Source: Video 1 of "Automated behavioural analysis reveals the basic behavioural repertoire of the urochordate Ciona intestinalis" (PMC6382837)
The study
The authors film free-swimming larvae of the tunicate Ciona intestinalis, track them automatically, and use clustering of speed, acceleration and turning to sort their movement into behavioural modes.

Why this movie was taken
It is one of five example videos with the computed mode overlaid on the recording. Larvae (1-3 per arena) swim in a round agarose arena 10 mm across and 3 mm high, seen through a stereomicroscope under infrared light; there is no fluorescent marker. The age and rearing condition of these animals are not stated. The blue text is the mode the classifier assigns to the tracked animal at that moment. Coloured dots mark that animal's tracked centre (mostly its head) over a 50-frame window: green for the 25 positions after the current time, red for the 25 before (the video legend; a figure legend gives the reverse). Behaviour recordings were made at 30 frames/s; the playback speed is not stated. No scale bar or clock.

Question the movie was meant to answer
How does the labelled larva move, if at all, and does the assigned mode fit what is seen?

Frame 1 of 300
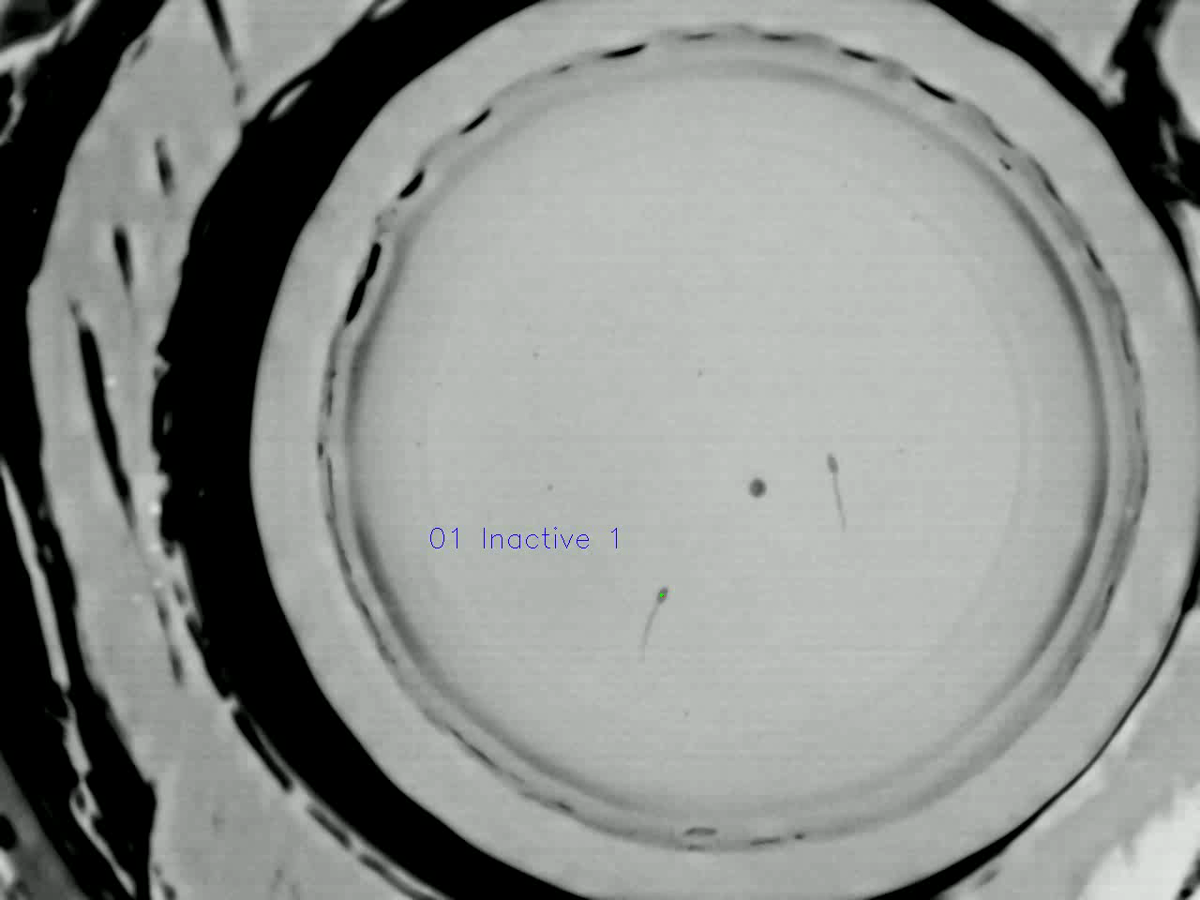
The Ciona larva is a minimal chordate swimmer: a trunk carrying the brain and, at its front, adhesive papillae, followed by a tail stiffened by a notochord. In Ciona generally, motor ganglion neurons drive a band of muscle cells along each side of the tail. Alternating left-right contraction bends the tail and propels the animal, with the pigmented otolith and ocellus supplying gravity and light cues. The larva does not feed, so swimming spends yolk reserves on finding a place to settle, and bouts alternate with rest. The experiment asks how this small circuit's output divides into distinct modes, here one classed as inactive.

Two larvae lie well apart in the open arena, each about a tenth of its width long, as expected for roughly 1 mm animals. The tracked larva holds its tail out behind the trunk in a shallow curve, without the strong bend of a vigorous stroke or turn. Its tracked positions pile up on the trunk; if they are the upcoming ones, it will hardly travel for about 0.8 s of recording, which fits "Inactive". One frame cannot exclude weak tail flicks, nor separate neural quiescence from adhesion by the papillae. The compact round body between the larvae is perhaps an unhatched embryo.

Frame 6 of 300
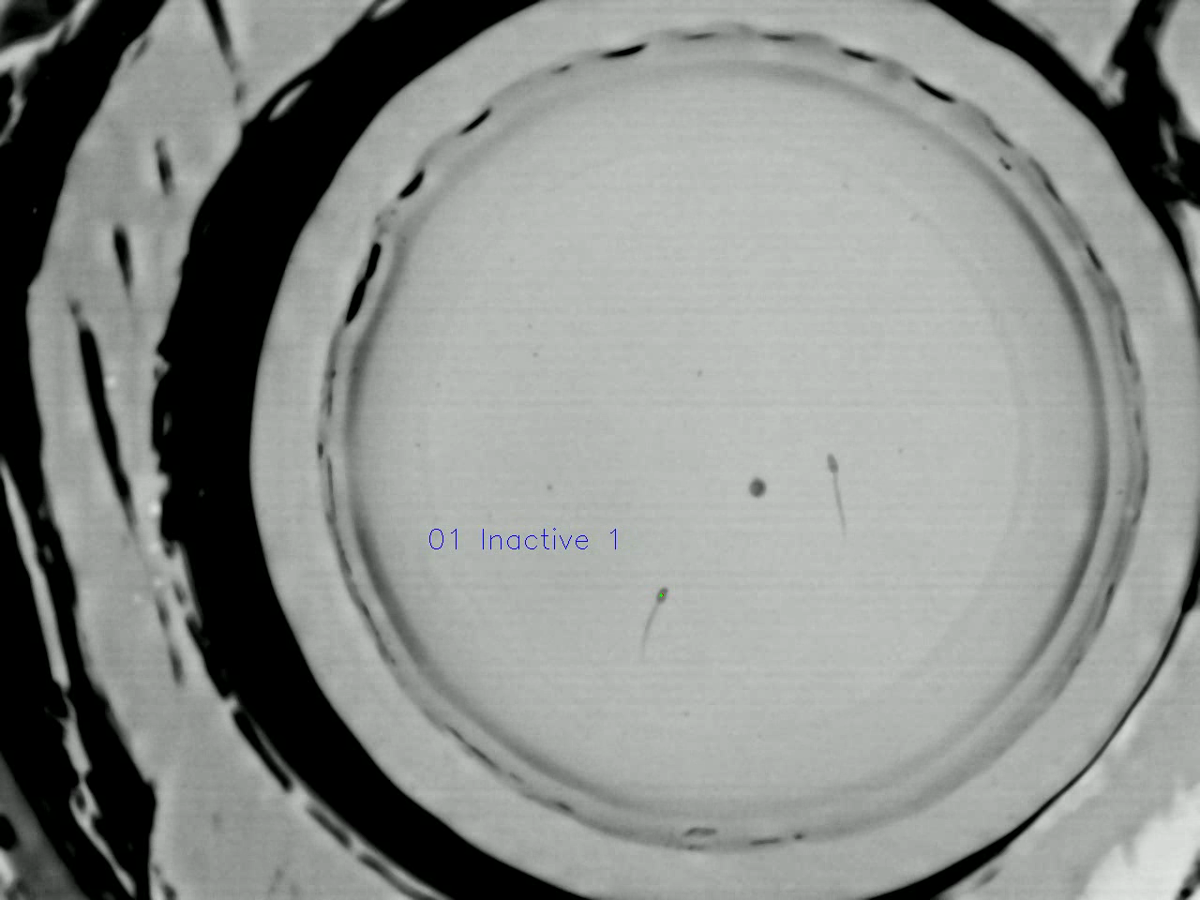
The tracked larva stays at rest. Over five recording intervals, about 0.17 s at 30 frames/s, its trunk keeps its place and heading, and its tail keeps the same shallow curve. Swimming Ciona larvae generally beat the tail many times per second, so a swim bout should have shown changing bends or a blurred tail, along with an advancing trunk. Motor ganglion output to the tail muscle is therefore probably silent or too weak to bend the tail. The unchanging curve could be a passive resting shape or a slight steady contraction on one side, and outline alone cannot tell these apart.

The second larva shows no stroke either. A slow drift of some micrometres per second would move either animal by only a micrometre or so in this time, so the interval cannot tell whether they hang in slowly moving water, lie on the agarose floor or are held by their papillae. "Inactive" fits so far, though this interval is too short to distinguish a brief pause from lasting rest.

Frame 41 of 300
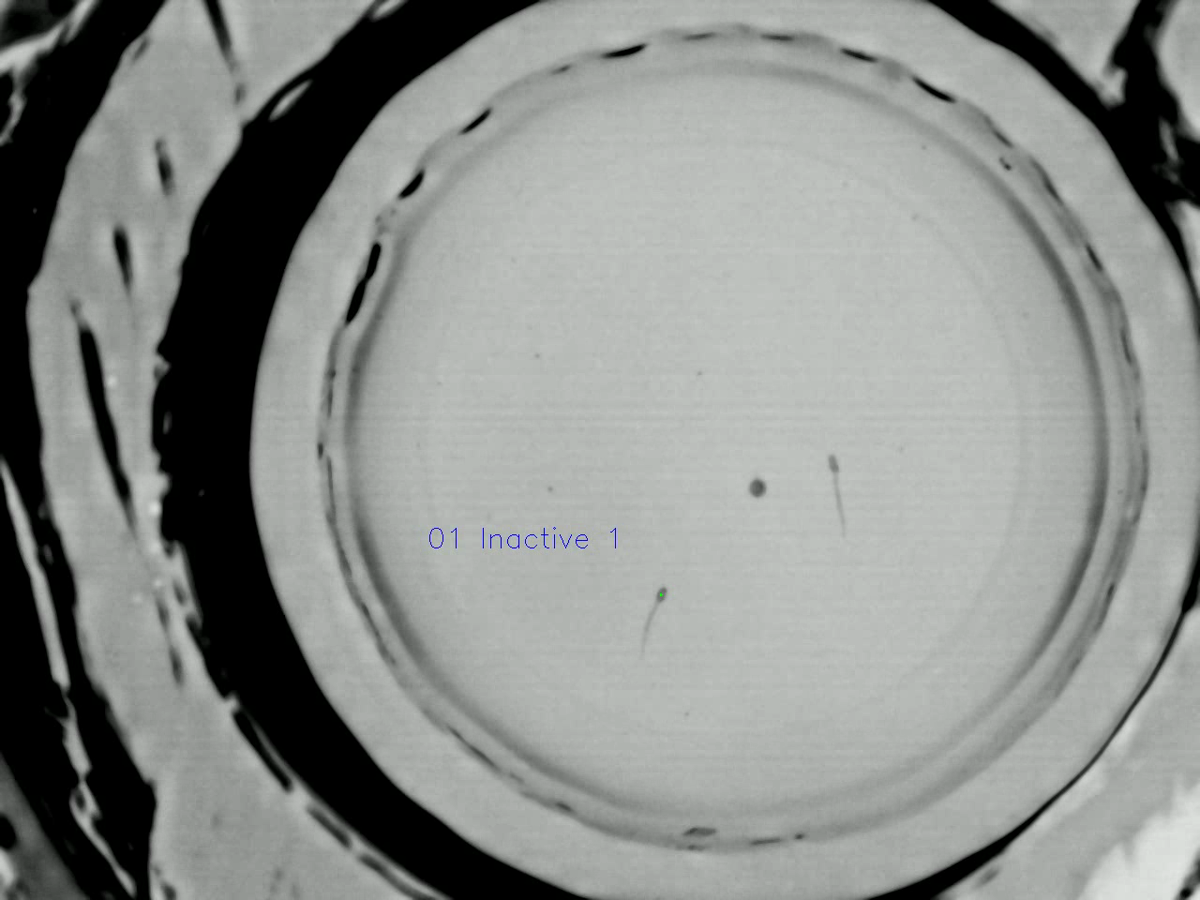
The tracked larva makes no swim stroke for about another 1.2 s of recording (at 30 frames/s), so the pause now outlasts many cycles of the tail beat known from swimming Ciona. Its tail holds the same shallow curve in every recorded frame, with no alternating bends and no flick, so the motor ganglion is probably not driving a swim bout. Yet the animal is not fixed: its trunk creeps sideways, across its own axis, by about 10 µm, roughly 1% of body length. A stroke would push the animal ahead in a jerk, so this slow slide is more likely passive drift of a quiet body.

The second larva also makes no stroke, but it turns slowly by a degree or two, its trunk and tail end moving to opposite sides. Shared quiescence is compatible with independent rests or with a common condition such as age or lack of stimulus; two animals cannot decide between these. "Inactive" still fits.

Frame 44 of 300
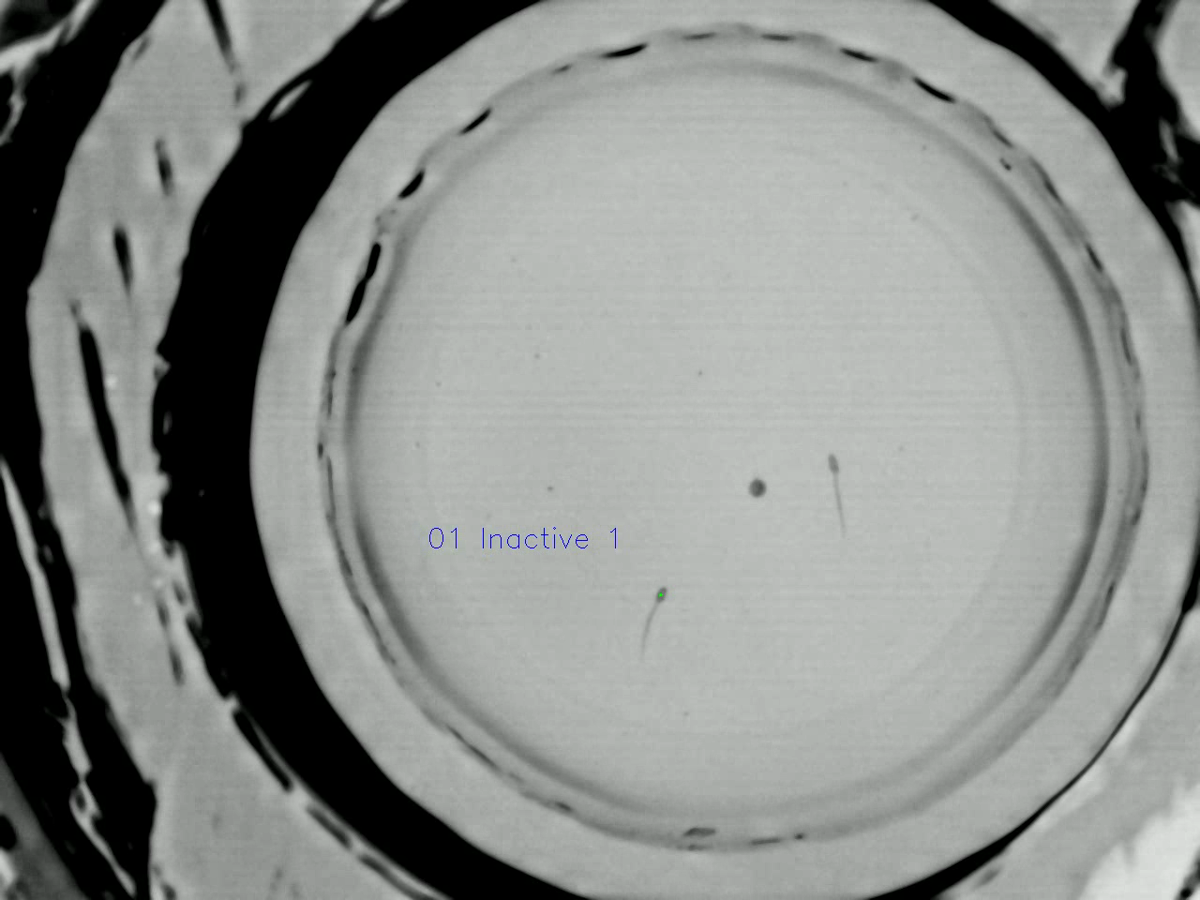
The tracked larva remains at rest, with no visible tail stroke over about another 0.1 s (at 30 frames/s). Its trunk holds its place and heading and its tail keeps the same shallow curve from one recorded frame to the next. In this short stretch a flick could not have slipped between widely spaced samples, which was the caveat earlier. Swimming Ciona tails generally beat at ten or more cycles per second, so a bout should have shown at least one reversal of the bend, or a blurred tail, along with some advance. The motor ganglion is therefore probably still not driving the tail muscle strongly enough to bend it, although silent neurons and subthreshold activity would look the same here.

The second larva is also unchanged. "Inactive" still fits, but so brief an interval adds nothing on whether the larva is resting freely or attached by its papillae.

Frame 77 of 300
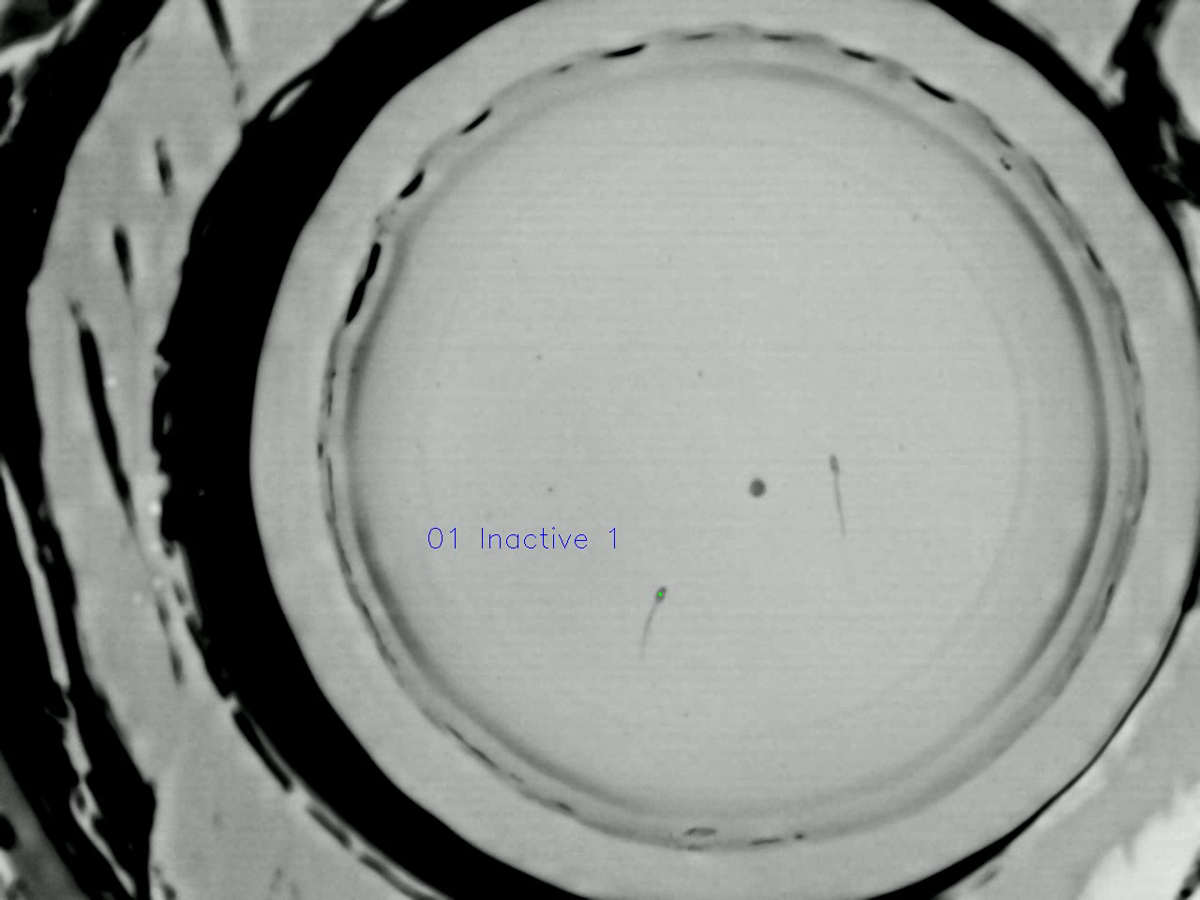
The tracked larva makes no swim stroke for about another 1.1 s of recording (at 30 frames/s), bringing the observed pause to roughly 2.5 s. Its tail keeps the same shallow curve in every recorded frame, while its trunk creeps a further 10 µm or so sideways. Its tracked positions, which span moments on either side of the current one, remain piled on the trunk, so the larva has not made a brief excursion and returned.

The motor ganglion is probably still not recruiting the tail muscle into a swim bout. The lasting curve may be held passively by the notochord and surrounding tunic, though weak one-sided muscle tone is not excluded. The second larva turns by another degree or more, again without a stroke. Some specks in the arena stay fixed while others drift, one of them about three times as far as the tracked trunk over the 2.5 s so far, so weak water movement probably carries the quiet animals. "Inactive" continues to fit, without showing whether the larva is resting or unable to swim.

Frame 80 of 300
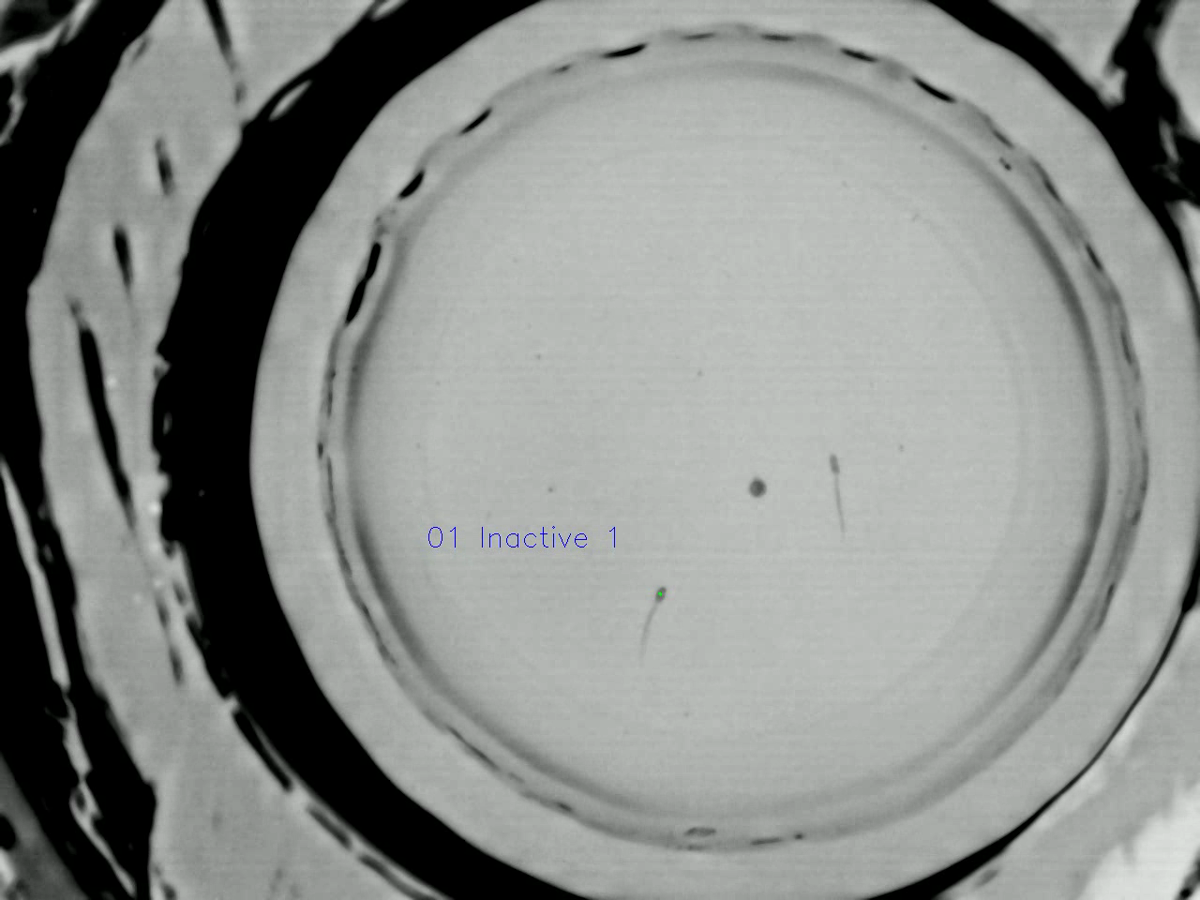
The tracked larva remains at rest over about another 0.1 s of recording (at 30 frames/s), with no swim stroke in any consecutive recorded frame. Its trunk keeps its place and heading and its tail keeps the same shallow curve, so the motor ganglion is probably still not driving the tail muscle into visible bending. The thin tail tip is faint against the background, so a twitch confined to it could escape notice.

The second larva also holds its position and posture. "Inactive" still fits the tracked animal, but this short stretch adds only slightly to the length of the pause and does not reveal its cause: low motor drive in a free larva and attachment by the papillae would look alike here.

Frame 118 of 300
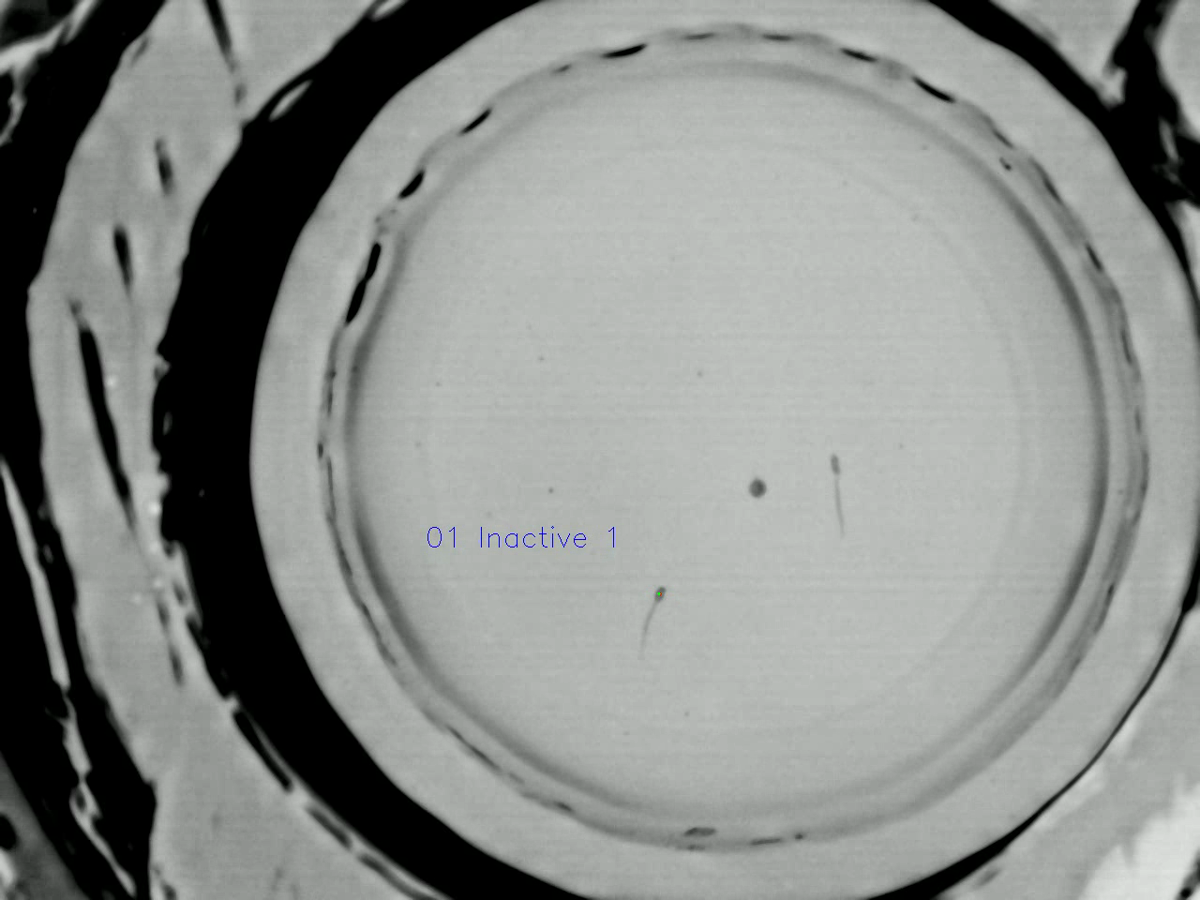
The tracked larva makes no swim stroke for about another 1.3 s of recording (at 30 frames/s), bringing the observed pause to nearly 4 s. Its tail holds the same shallow curve in every recorded frame, with no flick, so the motor ganglion is probably still not driving a swim bout. Its trunk continues to creep sideways, by about 10 µm in this interval and about 30 µm since the start. The tail end hardly moves sideways, so the whole animal swings very slowly about its tail end rather than advancing.

The tail's constant curve during this swing fits a passive resting shape a little better than fluctuating muscle activity, but steady one-sided tone remains possible. The second larva also turns, by another degree or two, and the compact round body between them shows no movement that would confirm it is a live embryo. "Inactive" continues to fit. The moving front of the trunk makes papillar attachment to the fixed floor less likely, while rest and inability to swim remain indistinguishable without a stimulus or a later bout.

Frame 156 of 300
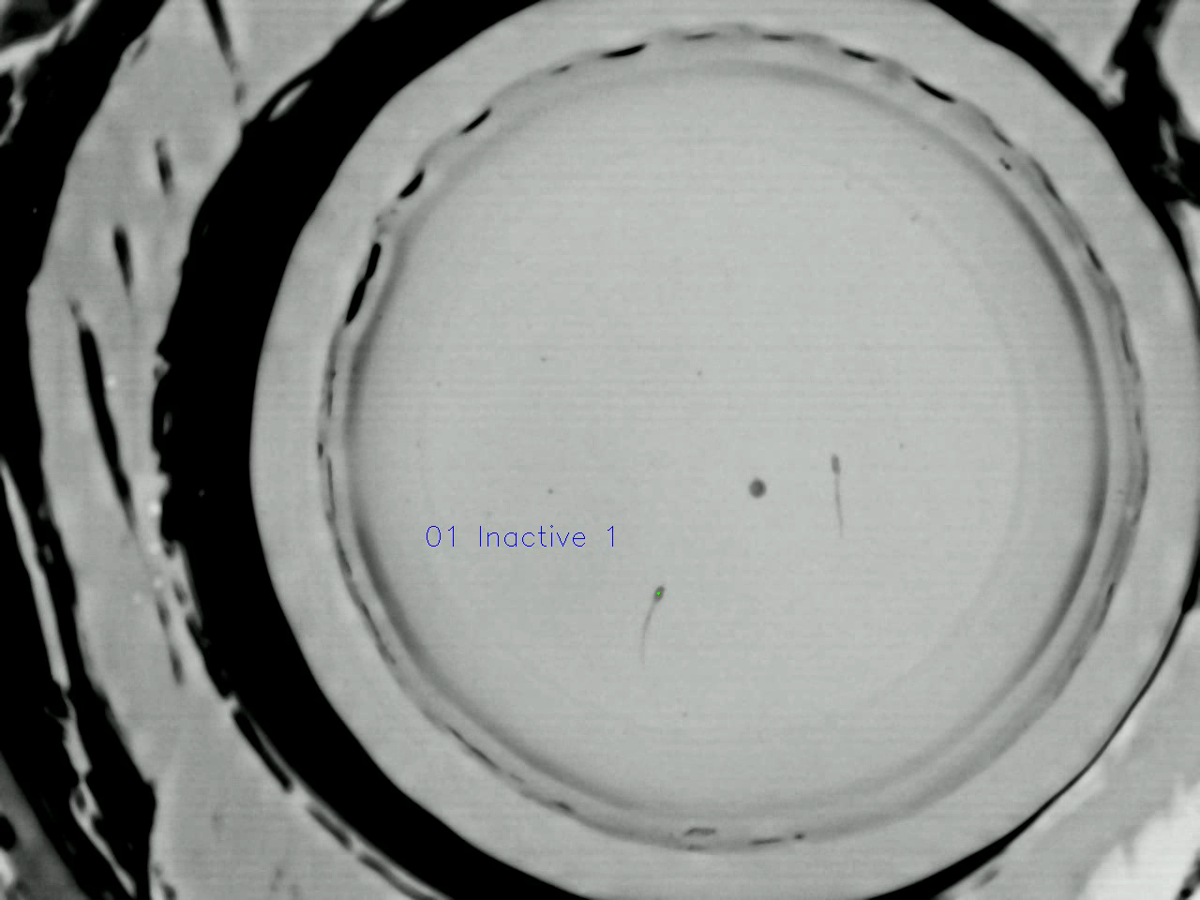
The tracked larva makes no swim stroke for about another 1.3 s of recording (at 30 frames/s), so the pause now exceeds 5 s. Its tail shows the same shallow curve in every recorded frame, so the motor ganglion is probably still not driving the tail muscle into a swim bout. Its trunk creeps sideways by a further 13 µm or so. The second larva keeps turning by about a degree, its tail end now moving more than its trunk.

The lack of tail shortening says little about settlement: Ciona larvae must stay attached for about 30 minutes before metamorphosis starts, but they also keep beating the tail while attached, which presses the body against the surface [PMC12176390]. A larva whose tail is quiet and whose trunk slides is therefore not what recent, firm attachment would be expected to look like, though it does not exclude it. "Inactive" still fits the movement, without revealing whether the larva is resting or unable to swim.

